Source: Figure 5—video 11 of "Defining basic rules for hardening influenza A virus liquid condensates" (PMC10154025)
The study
The authors infect human lung A549 cells with influenza A virus (strain PR8). Viral ribonucleoproteins (vRNPs, the viral RNA segments coated with nucleoprotein, NP) gather with the host protein Rab11a in cytosolic condensates called viral inclusions. The authors vary temperature, the amounts of vRNPs and Rab11a, and the interactions between vRNPs, and test the effect on the inclusions' material properties.

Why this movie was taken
It belongs to a photoactivation experiment in live infected cells overexpressing Rab11a, treated with DMSO only (vehicle), about 12–16 h after infection. Photoactivatable paCherry-NP was switched on with 405 nm light in a chosen region and its fluorescence followed there. This file shows only the other channel, GFP-Rab11a wild type (green), which marks Rab11a; the paCherry-NP signal and the activated region are not shown. Single panel, stated speed 1 s per frame; the printed clock runs from 00:00:00 to 00:01:58, apparently h:min:s. Scale bar 10 µm.

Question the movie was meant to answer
With Rab11a overexpressed, how do the Rab11a-marked structures behave over about two minutes, as a reference for following NP in the inclusions?

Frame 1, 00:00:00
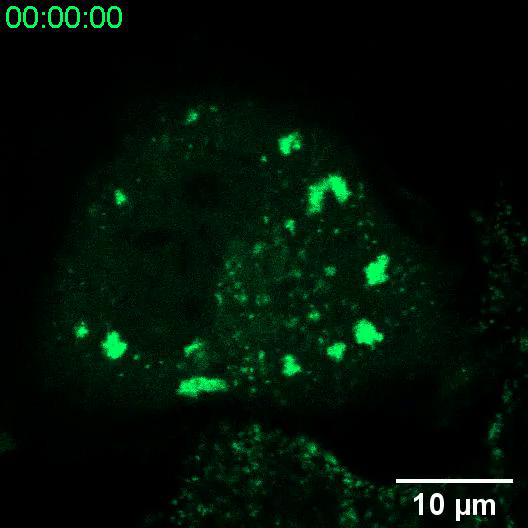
Rab11a is a small GTPase on recycling endosomes, where in its GTP-bound form it recruits adaptors and motors that carry vesicles toward the plasma membrane. From other work, influenza vRNPs leaving the nucleus bind Rab11a through the PB2 subunit of their polymerase [PMC8906434]. Whether they displace its adaptors is disputed [PMC10695400]. They concentrate with Rab11a-bearing membranes in condensates near ER exit sites, where the eight genome segments are thought to meet [PMC6456594]. Here extra GFP-Rab11a tests whether changing this host partner alters how the inclusions exchange, move and fuse. With only vehicle present, this is the untreated reference.

The central cell already holds its Rab11a in two populations. About a dozen intense bodies, the largest 2–4 µm long, lie mostly toward the cell periphery and are probably viral inclusions, although NP is not shown to confirm it. Many small, dim puncta, probably endosomes or small inclusions, gather beside a puncta-poor region that is likely the nucleus. Several large bodies are lobed, elongated or arched rather than round, which could reflect clustered smaller units, tethering to membranes, or slow relaxation; one frame cannot separate these. Neighbouring cells contain only fine puncta, as expected of ordinary recycling endosomes, so they may be uninfected, at an earlier stage, or expressing less Rab11a.

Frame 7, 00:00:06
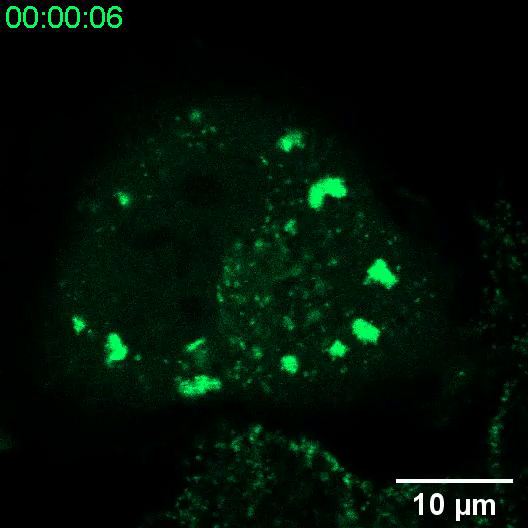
The inclusions are deformable and constantly remodelled, yet stay nearly anchored: within six seconds the large Rab11a bodies change outline while their centres shift only about half a micrometre or less. The arched body draws its two limbs together into a thicker, smoother crescent over the first few seconds. This is the direction expected if cohesion pulls Rab11a-vRNP material together, although the arch remains. Its neighbour nearer the cell edge instead goes from elongated to angular, so surface tension alone does not explain the changes. Probably motors, cytoskeleton or moving ER membranes tug on soft clusters of vesicles and vRNPs. Rotation or movement through the optical section could also contribute.

Such rapid reshaping weakens my earlier suggestion that slow relaxation alone explains the irregular forms. The small puncta rearrange too quickly to follow individually, consistent with mobile vesicles, and no large inclusion clearly fuses with or separates from another.

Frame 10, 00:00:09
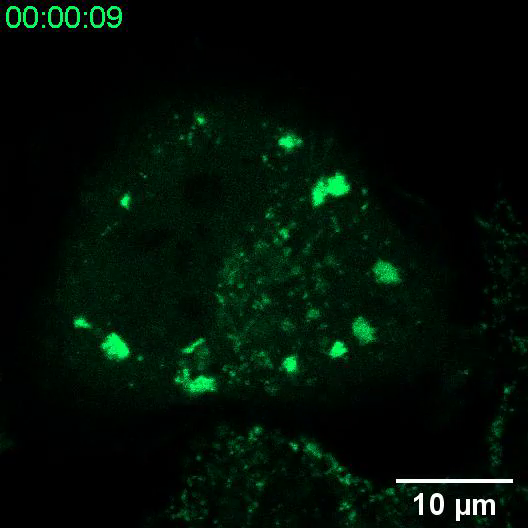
Two neighbouring inclusions near the cell edge abruptly lose about half of their GFP-Rab11a signal between 6 and 8 s and stay dim at 9 s, yet keep roughly their size and place. Bodies a few micrometres away remain bright. Sudden loss confined to two inclusions, with little shrinkage, is hard to explain by dissolution. In the companion paCherry-NP recording of this cell, exactly these two inclusions light up at 8 s, so both contain NP and are viral inclusions, and the 405 nm pulse probably bleached their GFP. Energy transfer from GFP to the newly activated paCherry could add to the drop. They become an accidental recovery test: any return of signal would report how fast Rab11a is replaced from outside.

Elsewhere, cohesion and pulling both seem to act. The inclusion beside the puncta-poor region compacts from a lobed to a blocky outline, while the arched body narrows into two lobes joined by a neck, so its earlier smoothing was not steady rounding. The elongated inclusion at the lower cell margin gathers into a compact mass with a looser cluster at one end, but clear fission is not established.

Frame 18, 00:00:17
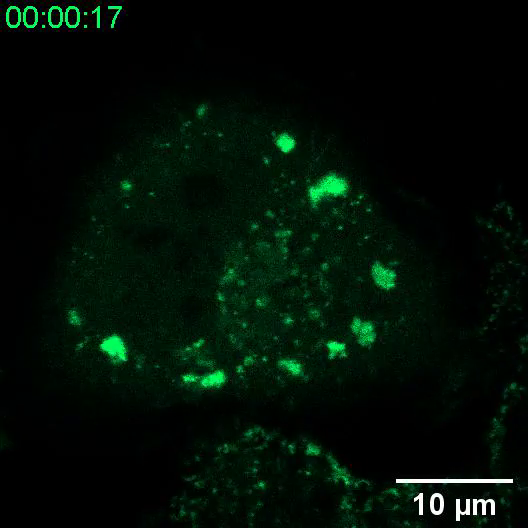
The inclusions keep reshaping in different directions at once, so local forces on each one probably matter as much as cohesion. The arched body's two lobes rejoin as their narrow neck fills in by about 14–16 s, and the inclusion near the upper margin compacts from ragged to nearly round. Meanwhile a small inclusion near the lower margin stretches obliquely, and its neighbour grows projections. The lower-margin inclusion spreads into a crescent beside a dark space, then flattens into a band thinned to a narrow bridge. The short rod above it breaks into fainter puncta. The dark space could be an unlabelled organelle that the Rab11a material wraps, which is a guess.

The two dimmed inclusions show no clear recovery roughly ten seconds after the activating pulse, yet their outlines still change. Their probably bleached Rab11a is therefore replaced slowly on this timescale, even though the inclusions deform readily.

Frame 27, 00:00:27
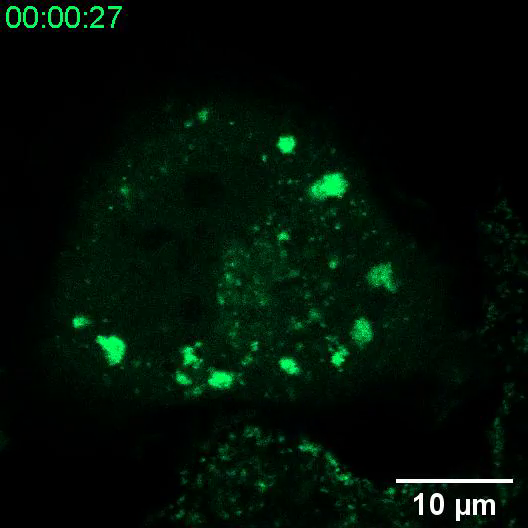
Inclusions both shed Rab11a material and gather it, as a clustered assembly of small units would. At the lower margin, the inclusion's thin bridge gives way to loose puncta by about 19–21 s. The main body then rounds into a compact oval, while the scattered material beside it condenses into two brighter clusters by 27 s. This looks like partial fission followed by local reassembly, although links or incoming material outside the optical section cannot be excluded. The small inclusion farther along that margin first stretches toward the cell interior, then loosens into a bright clump with trailing puncta, probably because transport forces exceed its cohesion.

The arched body instead draws in its limb over several seconds and ends as a smoother oval, so cohesion dominates there for now. The two dimmed inclusions still show no clear recovery after about twenty seconds. One becomes smoother and the other notched, which strengthens the view that their shape changes faster than their Rab11a is replaced.

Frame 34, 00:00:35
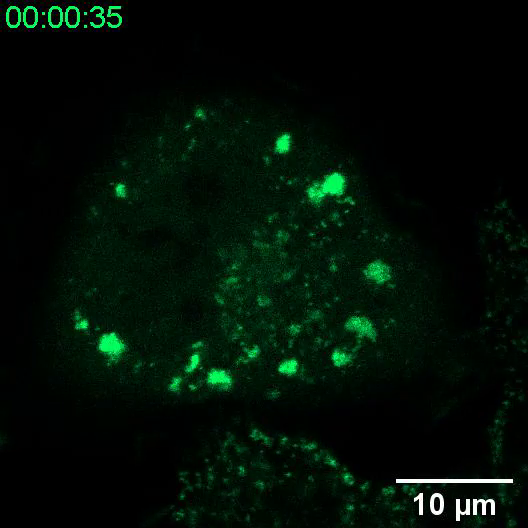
Cohesion and pulling keep alternating within single inclusions. The largest one, near the upper cell margin, develops a waist by 32 s and becomes a bright round body with a dimmer lobe attached. The lobes still touch at 35 s, so this is constriction rather than fission. Their unequal GFP-Rab11a brightness suggests that they are not mixing quickly, or that the dimmer lobe lies partly outside the optical section. The wedge-shaped inclusion near the lower margin rounds up, while a faint patch on the same side of the cell condenses into a compact body by 32 s.

The two dimmed inclusions still show no clear recovery after nearly thirty seconds. One retracts its projection and rounds, whereas the other spreads into a cap. A faint strand now lies between this cap and its brighter neighbour, which had opened briefly around a dark centre and then closed again. The strand could be a tether or passing vesicles. Any transfer of Rab11a along it is too small to brighten the cap visibly.

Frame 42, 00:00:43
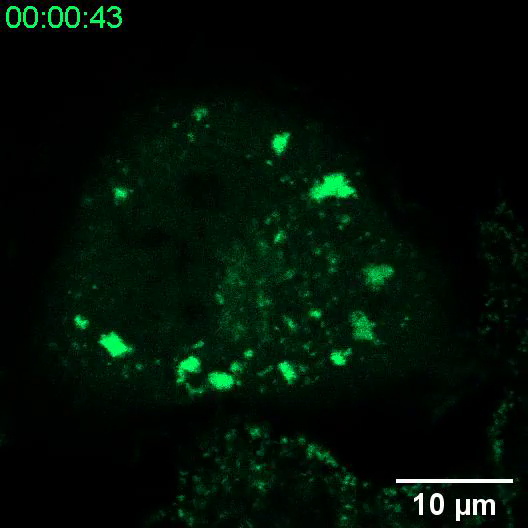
Inclusions are now coalescing as well as constricting, which fits a cohesive but loosely packed assembly. At the lower margin, the elongated inclusion swells and reaches its smaller neighbour by 42 s. The joined mass then gathers into a compact body, with a thin curved tail around a dark space pointing toward the adjacent inclusion, itself now a smoother oval. Nearby, a small clump stretches into a dumbbell at 40 s and separates into two puncta, so joining and splitting occur within micrometres of each other.

The largest inclusion reverses its constriction: its waist fills and the dim lobe brightens to match the main body within about eight seconds. This weakens my suggestion of slow mixing between the lobes; material may have flowed in, or the lobe moved into focus.

The two dimmed inclusions change outline but remain dim about 35 s on. The strand beside the lower one is no longer visible and brought no detectable recovery.

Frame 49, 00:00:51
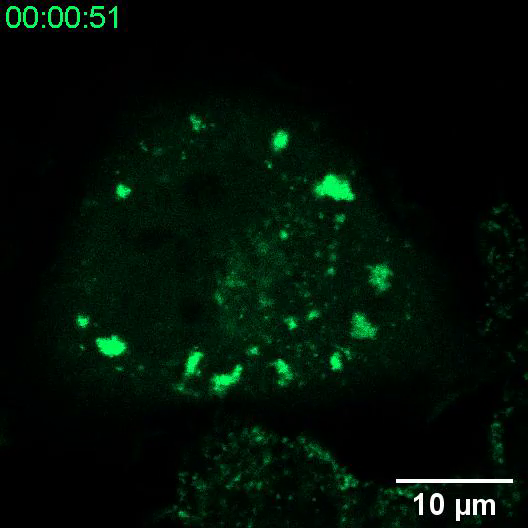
Small Rab11a clusters can be taken up by a large inclusion within seconds, and the product does not round up at once. At the lower margin, the oval inclusion stretches toward a small neighbouring clump, touches it by about 48 s, and then keeps it as a bent arm pointing into the cell. Adhesion therefore seems faster than full relaxation, or something outside, perhaps a cytoskeletal track or membrane, holds the arm extended. The inclusion beside it loses its curved tail, which breaks into faint puncta by 46 s, while its body draws out into an oblique rod.

The largest inclusion shows a cleft at 45 s, closes it by 48 s and ends as a more compact wedge, so cohesion prevails there again.

The lower dimmed inclusion nearly divides into lobes at 48 s but regathers by 51 s, and the upper one rounds and then turns ragged. Neither clearly regains GFP-Rab11a over 40 s after the drop, so internal rearrangement still outpaces any visible replacement from outside.

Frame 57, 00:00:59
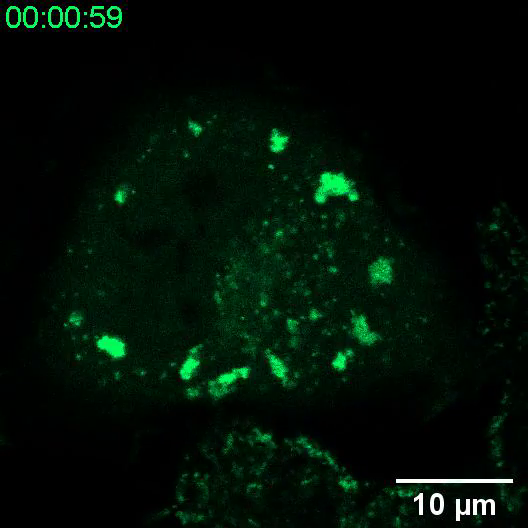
The inclusions still act as soft, cohesive clusters, but pulling now dominates in several of them. The largest gains one short leg by 58 s and a second by 59 s, both facing the cell interior and ending in rounded knobs around a notch. It may be drawn out by motors or membrane contacts, or may be wrapping an unlabelled organelle; both are guesses. At the lower margin, the loose clump first tightens by 55 s, then stretches into a spindle pointing inward. The bent arm of its neighbour straightens into a rod, with dimmer Rab11a material still attached on the outer side, so the captured material has not rounded up about ten seconds after contact.

The small body across the puncta-poor region fades by 56 s and partly returns by 59 s. Movement through the optical section is likelier than dissolution and reassembly.

Of the two dimmed inclusions, the upper becomes compact and the lower elongates. Neither clearly recovers about 50 s after the pulse, so slow replacement of Rab11a from outside remains the better reading.

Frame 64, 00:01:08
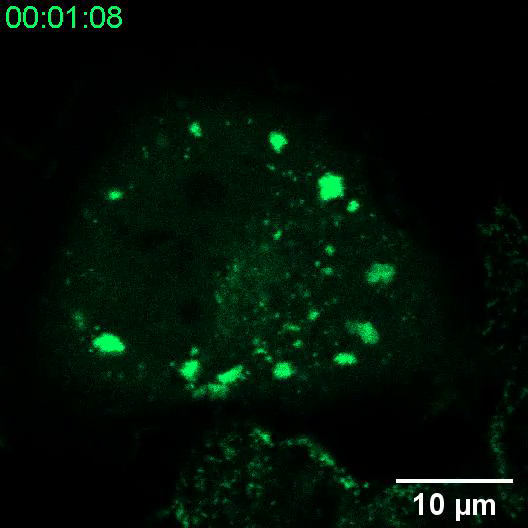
Cohesion regains the upper hand, and stretched inclusions either pull their extensions back in or leave them behind. The largest shows both outcomes: by 64 s one leg has merged into the body, while the other leg's knob separates and by 66–68 s sits as a distinct punctum beside a compact, blocky mass. This is the clearest fission so far, though a thin link outside the optical section remains possible. At the lower margin, the spindle gathers into a rounded body within about five seconds, with small puncta now lying along its former inward path. The oblique rod also compacts, leaving a punctum where its inner tip was. Its neighbour's dimmer outer material becomes more distinct and is still not blended in. Such rapid recoil suggests that the pulling forces are transient and that necks fail easily, as expected of loosely joined vesicles and vRNPs.

The two dimmed inclusions show no clear recovery after about a minute. The lower looks slightly brighter as it compacts, which probably reflects denser packing rather than incoming Rab11a.

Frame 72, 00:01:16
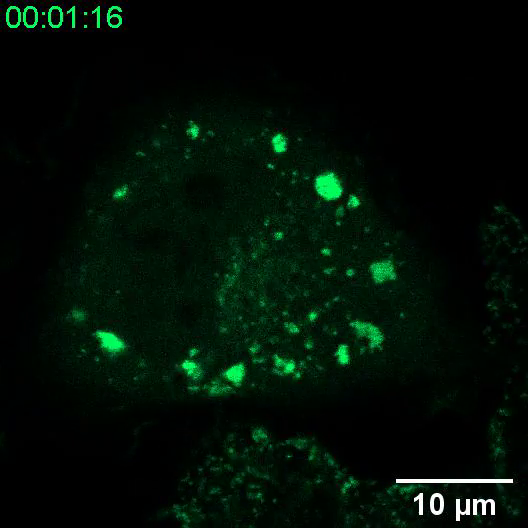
The inclusions are dispersing and regathering side by side, which fits clusters whose internal bonds break and re-form within seconds. At the lower margin, the rounded body that had formed from the spindle links up with the puncta along its inward path by 71 s, gathers into a clump by 74 s, then loosens into fragments by 76 s. The body nearest the puncta-poor region also loosens, while the rod between them compacts into a wedge. The rod's dimmer outer material is drawn into a curved tail at 71 s, then left as a separate, diffuse patch, so this contact never matured into full fusion.

The largest inclusion smooths into an oval. Its shed punctum remains about 2.5 µm away, centre to centre, without being recaptured, which strengthens the case for fission.

The lower dimmed inclusion extends a knobbed arm and spreads into a crescent, losing its slight brightening. That supports packing, rather than incoming Rab11a, as its cause. Neither dimmed inclusion clearly recovers after nearly 70 s.

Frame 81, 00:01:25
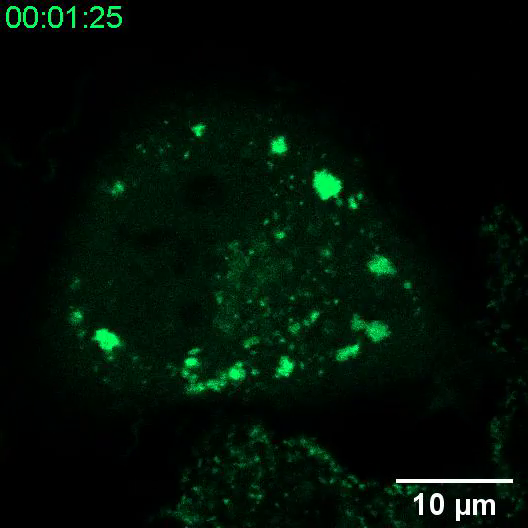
Rab11a clusters are reconnecting as readily as they scatter, so the separations of the last interval were not final. At the lower margin, the diffuse patch left beside the wedge condenses into a band by 77 s. By 84–85 s it has become a beaded chain running between the wedge and the loosening inclusion next to it. The wedge shrinks to a small round body meanwhile, so it may be feeding the chain, perhaps along a microtubule or ER membrane. My statement that this contact never matured still holds for fusion, but the patch remained able to reattach. The nearby fragments regather into a round body by about 84 s.

The largest inclusion's shed punctum stretches into a strand by 81 s, then breaks into smaller puncta without clear recapture.

The lower dimmed inclusion nearly divides at 81 s, then stays a dumbbell with a narrow neck. Its brighter neighbour becomes two-lobed, then draws into an oblique rod. Neither dimmed inclusion clearly recovers nearly 80 s after the pulse, so Rab11a replacement from the surroundings still looks slow.

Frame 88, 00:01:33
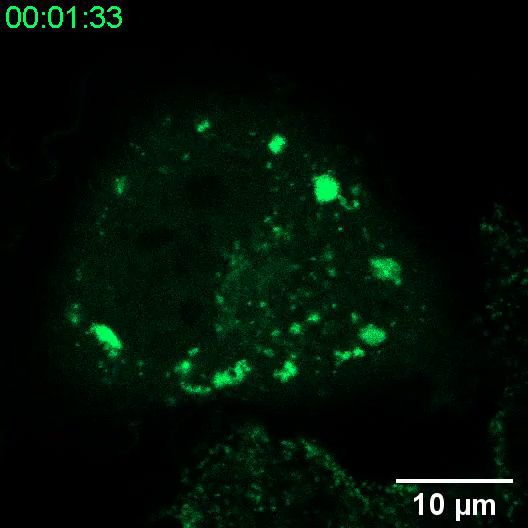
Rab11a clusters are reeling material back in, and they do so as strings of loosely linked units rather than as flowing drops. At the lower margin, the beaded chain thickens by 90 s, and most of it then gathers with the small round body into a lumpy mass. Only a thin arc remains near the loosened inclusion. The largest inclusion rounds up while its shed fragments form a curved strand that touches it at 93 s, so its earlier fission may not be final.

Deeper in the cytoplasm, puncta align into a strand about 5–6 µm long at 90 s and become separate puncta again by 92 s. This resembles vesicles or a recycling tubule moving along a microtubule, which is a guess.

The lower dimmed inclusion contracts to an oval, leaving a small punctum behind, while its brighter neighbour becomes beaded. A punctum also reaches the upper dimmed inclusion's edge, showing how whole clusters could deliver Rab11a. Even so, neither clearly recovers after about 85 s.

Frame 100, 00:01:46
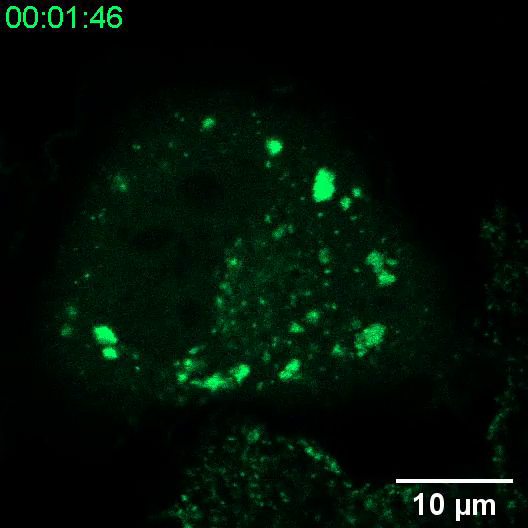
Rab11a clusters trade material by contact, but touching does not commit them to fusion. The main event is a capture: the lower dimmed inclusion's brighter neighbour separates into two puncta by 97 s, and one brushes the inclusion at 98 s, withdraws, then joins its edge by 106 s. The inclusion's summed GFP-Rab11a, about half its displayed pre-pulse level until now, rises to about 70% as the neighbour dwindles, while the two together hold a nearly constant total. This is what delivery by whole clusters predicts, rather than exchange with the cytosol. The upper dimmed inclusion breaks into connected lobes, and its total ends near its post-pulse level nearly 100 s on.

The strand at the largest inclusion withdraws and resolves into puncta that stay apart at 106 s, so the contact at 93 s did not reverse the earlier fission. At the lower margin, the thin arc meets the lumpy mass as one drawn-out band at 97 s, but part of it lies apart again by 98–100 s, and the mass gathers into two bright, closely apposed bodies. The elongated inclusion across the puncta-poor region pinches at its tip by about 100 s, leaving a rounded fragment beside the main body; a link outside the optical section is possible.

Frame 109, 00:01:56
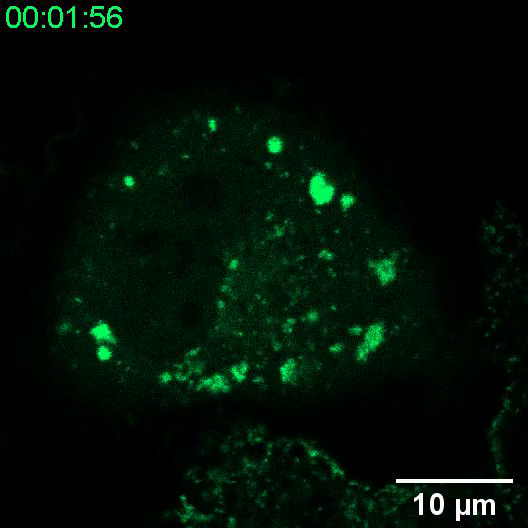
Rab11a fragments that left the largest inclusion still stick to one another: its two shed puncta meet and join between about 110 and 111 s, stretch as one body, then compact by 116 s. They remain separate from the parent, which becomes notched on the side facing them. Cohesion therefore survives fission, but nearness to the parent does not ensure recapture. Across the puncta-poor region, the pinched-off fragment rounds up beside the main body, perhaps still linked by a thin contact. A faint patch near the upper cell margin becomes a small, bright body by 111 s, either by gathering or by moving into focus. At the lower margin, the bridge gives way and the two bodies loosen among scattered puncta.

The lower dimmed inclusion keeps what it captured: its summed GFP-Rab11a stays near three quarters of its displayed pre-pulse level as it stretches a tapered tail. The upper one draws its lobes into an angular mass but stays near half, almost 110 s after the pulse. Partial recovery therefore follows coalescence with an unbleached cluster, whereas piecemeal replacement from outside remains slow, although a limited mobile pool or imaging bleaching could hide modest exchange.

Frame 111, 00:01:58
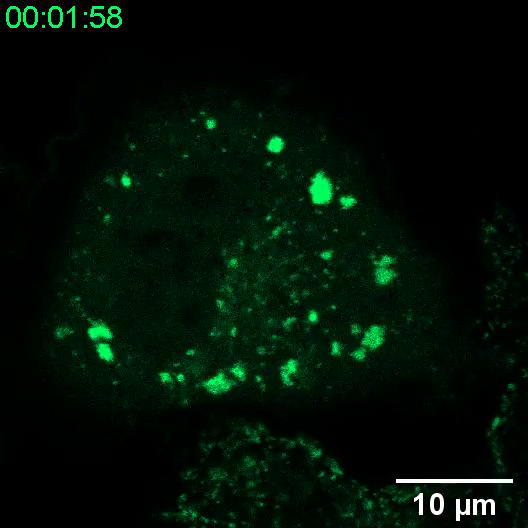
Rab11a inclusions go on dividing and compacting to the end of the movie, with no sign of settling into stable round drops. The largest fills its notch and becomes a smooth oval within two seconds, while its rejoined fragment stays apart. Across the puncta-poor region, the pinched-off fragment elongates and a narrow dark gap now separates it from the flattened main body, which strengthens the case for fission there. At the lower margin, one loosened body gathers into a denser mass abutting its neighbour, and most of the scattered puncta beside it disperse or leave focus.

The upper dimmed inclusion splits into two lobes across a cleft and still shows no clear recovery about 110 s after the pulse. The lower rounds up as its tail becomes a knob, and retains the signal gained by absorbing its neighbour's material. As a reference, then, this cell shows anchored, soft, cohesive clusters that remodel within seconds. Their Rab11a is replaced far more slowly unless another cluster merges in, an inference that rests on only two probably bleached inclusions.

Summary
Rab11a, a GTPase of recycling endosomes, gathers with influenza vRNPs in cytosolic condensates. Here the central cell keeps GFP-Rab11a in about a dozen large peripheral bodies, probably viral inclusions, and many small puncta, probably vesicles or small inclusions. The large bodies stay near their starting places but remodel within seconds, probably through competition between cohesion and pulling by motors or membranes. The arched body compacts into an oval by 27 s, extends two legs by 59 s, and by 66–68 s has retracted one and shed a knob from the other. Lower-margin inclusions join at about 42 s, take up a clump at 48 s, form a beaded chain by 84–85 s, then regather and divide again. Two inclusions lose about half of their signal between 6 and 8 s, when the companion recording shows paCherry-NP switched on in exactly these two; the pulse probably bleached their GFP. The upper shows no clear recovery by 118 s. The lower regains signal from about 106 s, when material from its unbleached neighbour joins it. No general trend toward round drops appears.

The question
The movie answers the question largely, for one cell. With Rab11a overexpressed, the large structures persist for two minutes as nearly anchored, deformable clusters that join, stretch and split repeatedly. Frames at 0, 27 and 59 s show the arched body compacting and then extending legs. Frames at 85 and 118 s show its shed material still apart, and the inclusion across the puncta-poor region dividing. Rab11a replacement from outside is slow, and visible recovery follows coalescence with another cluster, but this rests on two inclusions. The companion recording confirms NP in these two. Their activated NP signal falls by roughly a third to a half by the end, partly through imaging bleaching, while NP rises in the adjacent inclusion within about 35 s. Images are about 1.6 s apart, so faster steps are missed. One vehicle-treated cell gives no measure of the effect of overexpression or drug.

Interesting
1. The lower dimmed inclusion's summed GFP-Rab11a rises from about half to three quarters of its displayed pre-pulse level after contact with its neighbour, while the pair's total stays nearly constant. The upper, without a clear merger, stays near half although its NP signal falls, which argues against energy transfer as the main cause of dimming. Rab11a may be held on membranes that move as whole units. Other work found that bleached NP inclusions recover at very variable rates, some fast and completely [PMC6456594]. Confidence is moderate for the transfer and low for its generality. Bleaching whole and half inclusions, with unbleached controls, would separate internal mixing, mergers and exchange.

2. Fragments shed by the largest inclusion join each other at 110–111 s, yet stay apart from their parent despite brief contact at 93 s. Fusion may need specific surface contacts or a shared membrane track; other work suggests that the ER supports fusion and fission [PMC10695400]. I am fairly sure of the events in this optical section, but not of the cause. Fast volumetric imaging with ER and microtubule markers would test it.

3. The largest inclusion's centre ends about 0.6 µm from its start despite repeated remodelling, suggesting tethering, perhaps to ER. Confidence is moderate for the anchoring and low for the cause. In other work nocodazole greatly reduced fusion and fission [PMC6456594]. Tracking inclusions with an ER marker, with and without nocodazole, could distinguish membrane tethering from microtubule-based forces.

